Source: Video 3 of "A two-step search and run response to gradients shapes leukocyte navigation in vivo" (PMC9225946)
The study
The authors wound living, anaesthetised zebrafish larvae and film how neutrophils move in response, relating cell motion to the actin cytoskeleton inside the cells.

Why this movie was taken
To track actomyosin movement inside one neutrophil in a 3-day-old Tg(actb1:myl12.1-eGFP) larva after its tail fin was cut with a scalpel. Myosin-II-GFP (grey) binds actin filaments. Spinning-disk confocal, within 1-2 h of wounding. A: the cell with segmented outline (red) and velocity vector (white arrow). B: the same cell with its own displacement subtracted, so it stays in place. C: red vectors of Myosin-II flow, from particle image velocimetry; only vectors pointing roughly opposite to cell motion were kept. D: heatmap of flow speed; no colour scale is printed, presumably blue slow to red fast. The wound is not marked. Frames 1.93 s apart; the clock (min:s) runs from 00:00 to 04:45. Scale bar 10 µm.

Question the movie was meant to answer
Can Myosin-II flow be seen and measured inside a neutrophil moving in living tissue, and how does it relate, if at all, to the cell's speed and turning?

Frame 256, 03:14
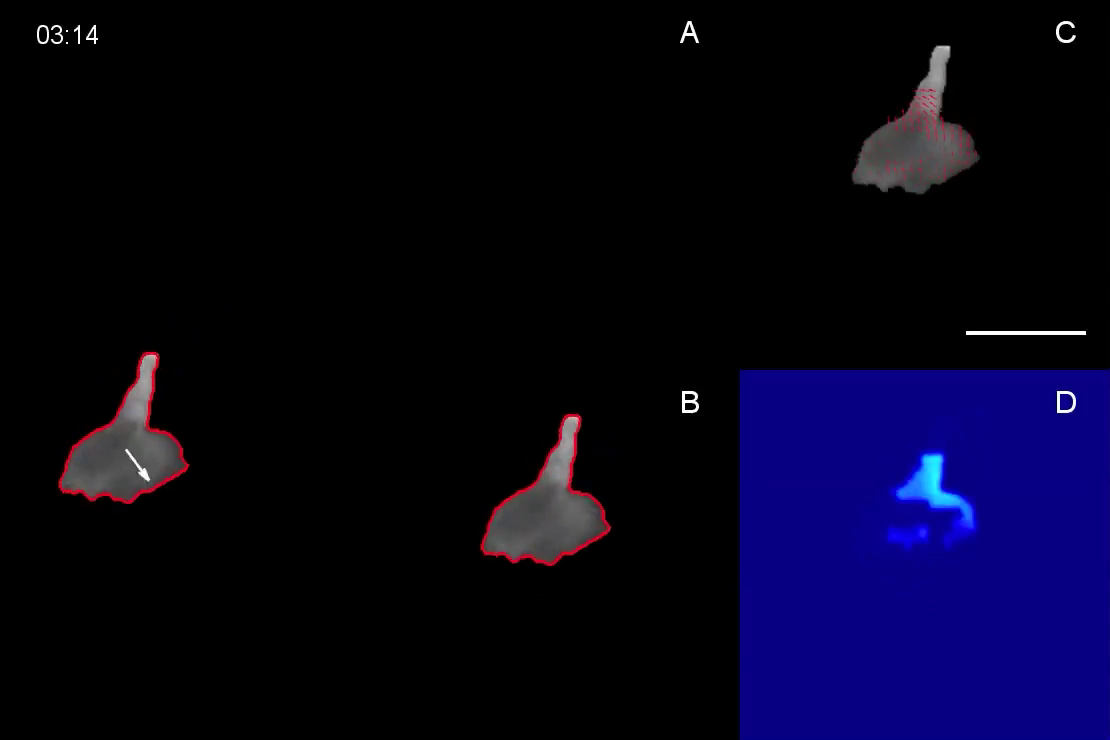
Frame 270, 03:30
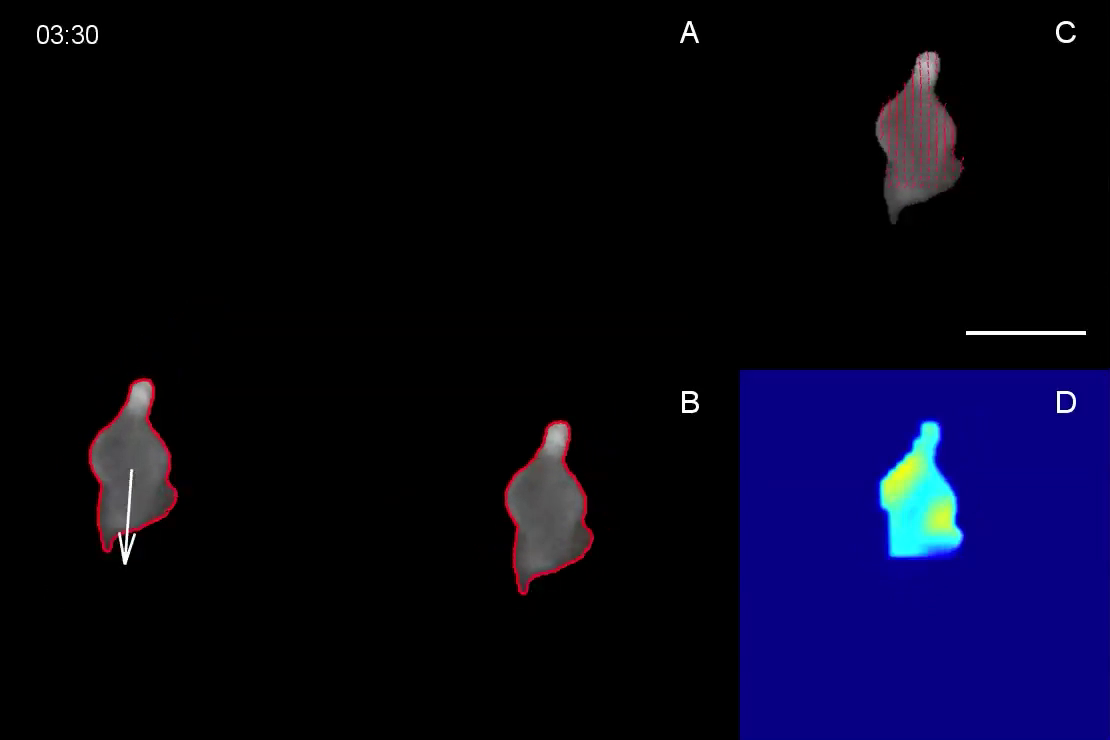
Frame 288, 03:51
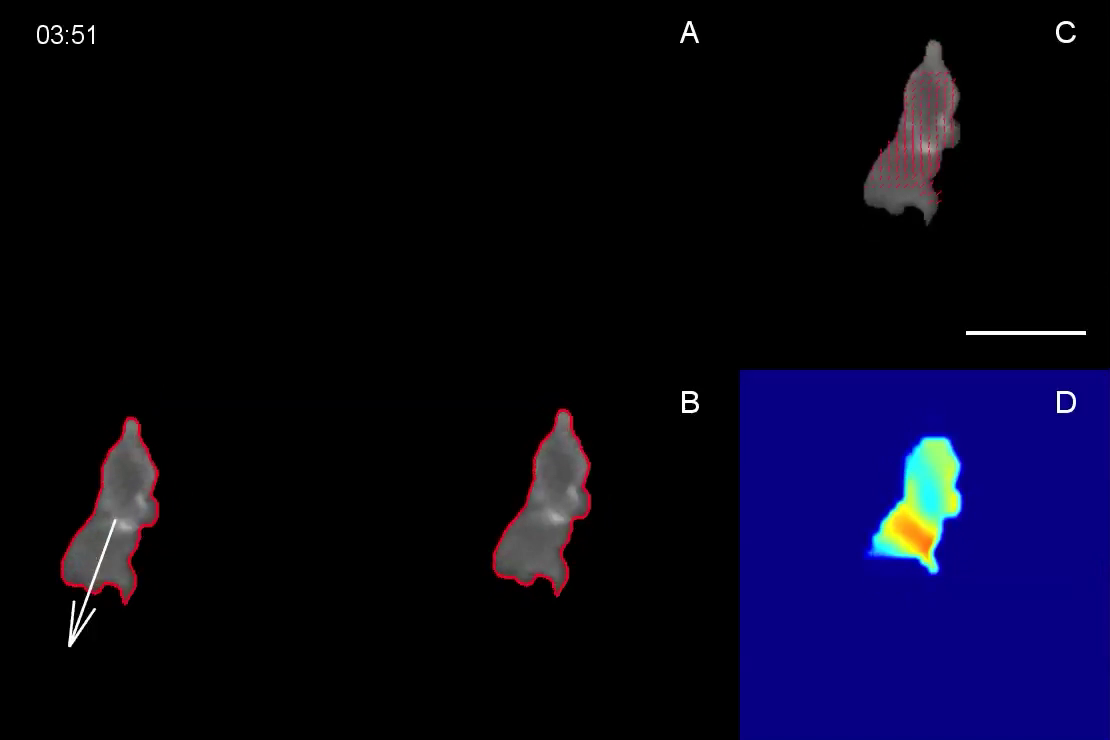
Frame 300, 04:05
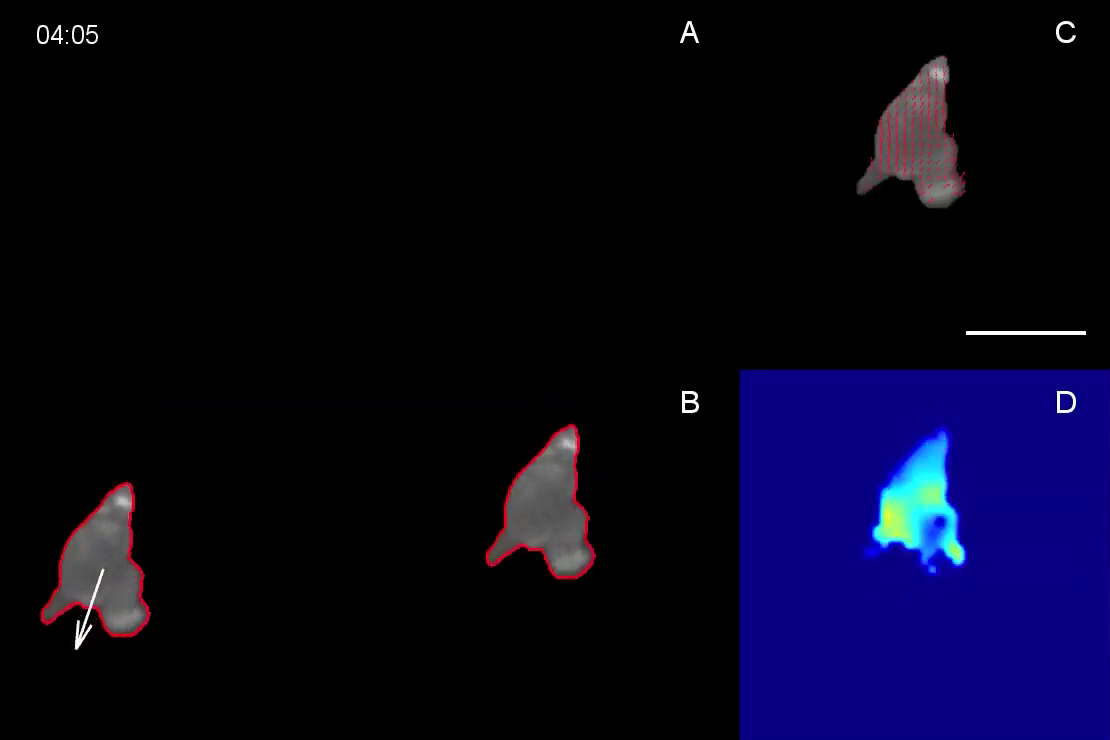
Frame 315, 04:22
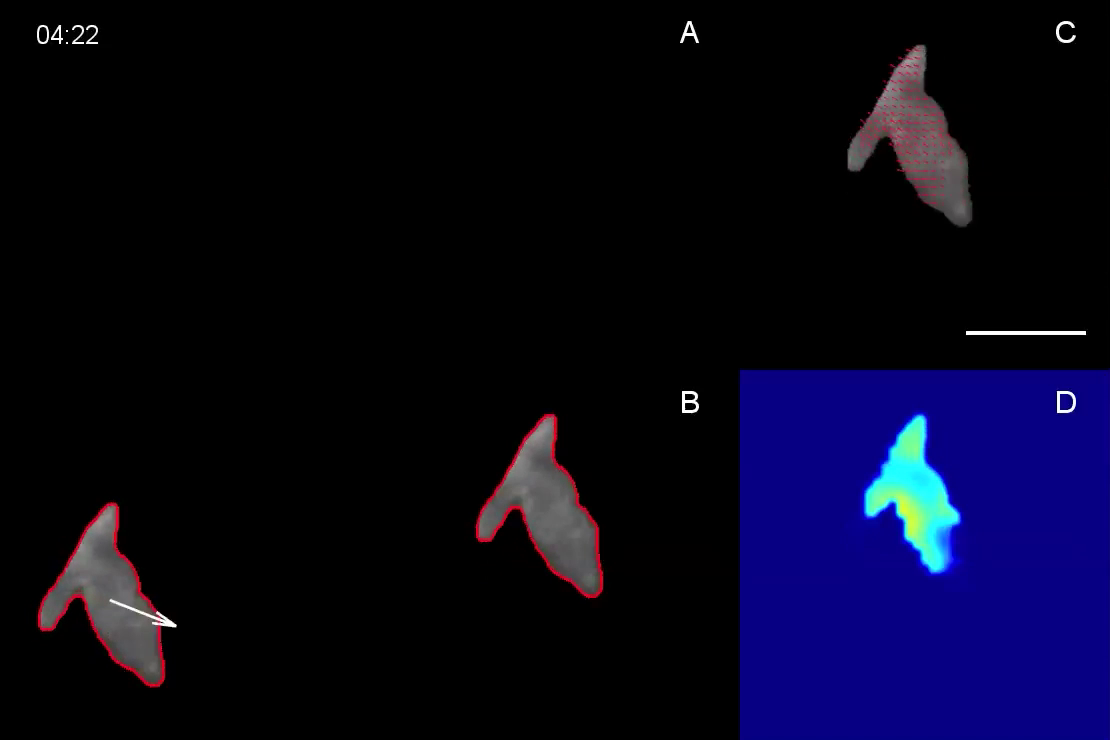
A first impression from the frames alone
Rearward Myosin-II movement in the tissue frame precedes the surge. Seen: at 03:43-03:47 Myosin-II texture moves rearward in the tissue itself (roughly 3-6 µm/min, per the notes), and flow is strong behind the edge while speed is at its local minimum. Speed then roughly doubles by 03:51 and rises further by 03:55. Displacement subtraction cannot create tissue-frame motion and inflates flow least when the cell is slow, so this is the best candidate for retrograde flow leading speed, against the movie-wide trend of no visible lag. Inference: the front may load against its substrate before the body is pulled forward. Lobe retraction or focus drift could mimic it.

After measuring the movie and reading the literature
Myosin slides backward before one neutrophil speeds up
In one crawling fish neutrophil, myosin-labelled material behind the front edge moved backward relative to the surrounding tissue for about 4 seconds just before one of its five speed-ups (a briefer sign came near one other); whether this drives the speed-up is untested.

The tests that would show cause (many cells aligned on speed minima, z-stacks, adhesion or F-actin markers, acute inhibition) cannot be run here, and the one general test available, a lead of flow over speed across the movie, came out negative. What follows is one event in one cell.

When a neutrophil crawls, its actomyosin usually slides rearward relative to the cell. Whether it also slides rearward relative to the tissue, as it would if grip were imperfect, cannot be read from the paper's maps, which subtract cell displacement and keep only backward vectors. I repeated the velocimetry unfiltered and restored the displacement. An imposed shift was recovered within 0.03 px; a paused stretch gave 0.1 ± 0.9 µm/min.

The observation holds, more narrowly than first written. At 224-226 s the material behind the edge is about still. At 228-230 s it moves rearward in tissue at 6.1 and 5.4 µm/min, intervals excluding zero, while the cell is slowest (9-10 µm/min). Speed then jumps to 17 and passes 20. The rearward step survived four settings and is the strongest in the movie. A bright Myosin-II focus then appears ahead of the presumed nucleus, slides back at 31, 23 and 12 µm/min during the surge, and stands still for about 4 s as the tail approaches. Front area loss stops at the jump, but front gain rises only briefly and rear loss dominates later.

The simplest reading is a contraction that slips and then grips. Motion and timing are seen; contraction, slip, grip and cause are untested. Lobe retraction, cortex rolling, sweeping recruitment and signal from a neighbouring cell remain open.

Of five surges, two show clear rearward front flow at the minimum, one of them in a single frame; two show neither sign. At 52 s rearward flow was followed by no surge. The enrichment at minima is modest, post hoc and includes this event. The authors' 25-cell correlation peaks at zero lag (Fig. 2G), as does panel D here. The other movies lack Myosin-II, and the one opened is too slow.

I found no tissue-frame motion, lead or travelling focus in the source passages, Fig. 2, Fig. S2 or review history. The nearest opened work is rearward myosin flow in fly germ cells, with related work in zebrafish germ cells and neutrophil traction on epithelium. What is left is a single, measured timing in a neutrophil: a new case of a known kind.

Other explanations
1. Side-lobe retraction, fold or 3D rolling of the cortex. For: front area loss peaks (0.64 µm²/s) at frame 285 with a side lobe present. Against: the motion survives 18 px erosion and the focus lies inside the outline. No z data. Probability 0.22.
2. Focus change or myosin recruitment sweeping rearward without material transport. For: the focus brightens about 1.5-fold while moving. Against: whole-cell intensity changes by at most 7%. Probability 0.15.
3. Neighbouring-cell signal pulled rearward: the promoter line is expected to label tissue too (inference); E-cadherin clusters in epithelium move retrograde as neutrophils pass (PMC12889812). For: the focus goes rearward then stands still. Against: it stays inside the outline as the tail arrives. Not separable without a neutrophil-only label. Probability 0.08.
4. Subtraction artefact or whole-sample drift: unlikely, as rear and front edge move forward in the same frames. Probability 0.03.
Caution: the speed minimum is partly mechanical, since front retraction itself lowers centroid speed.

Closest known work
Nearest: PMC9473612 (opened), Drosophila germ cells in vivo. Myosin II foci flow rearward at about migration speed and actin faster than the cell. Same: rearward actomyosin motion in living tissue. Different: germ cells, continuous flow, no timing to a speed surge in the passages read.
PMC7588466 (opened): zebrafish germ cells, myosin-dependent backward actin flow limited by E-cadherin friction. Same slip-versus-grip idea; not neutrophils.
PMC12889812 (opened): zebrafish neutrophils pull epithelial E-cadherin clusters retrograde. Same cell and tissue type; neighbour marker, not myosin.
PMC13015316 (opened): mouse neutrophil myosin lattices at front, bundles at rear; persistence, no tissue-frame flow found.
PMC12307229 (opened): central actin pool ahead of nucleus, dendritic cells; actin, not myosin.
PMC9225946 (source, opened): same data, cell frame, lag 0.
PMC6708378: could not be opened.
Left as new: the timing, seen once clearly in one neutrophil, of a 4 s rearward tissue-frame episode before a surge, and a focus that slides and then stands still.

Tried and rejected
General rule 'flow leads speed': rejected for this cell. Signed rearward front flow correlates with speed most strongly at lag 0 to -1 frame and with the opposite sign (-0.5); rearward area fraction has weak peaks (0.34) at both +3-4 and -5-6 frames. Counter-example: rearward area fraction 0.5 at 52 s without a surge. Surges at frames 186 and 258 show no clear preceding rearward flow; 220 shows raised area fraction but a forward front median (+4.0). Start at 03:43-03:45: weak, intervals include zero. Core median PIV is about 0 at 231-237 s although the focus moves back, so the focus was tracked separately. Jerk at 293-295: my registration error. Automatic nucleus track jumped and was not used. My earlier statement that the focus stays fixed for 6 s and fades in the tail relied on positions at the tracker's search limit; the usable hold is about 4 s.

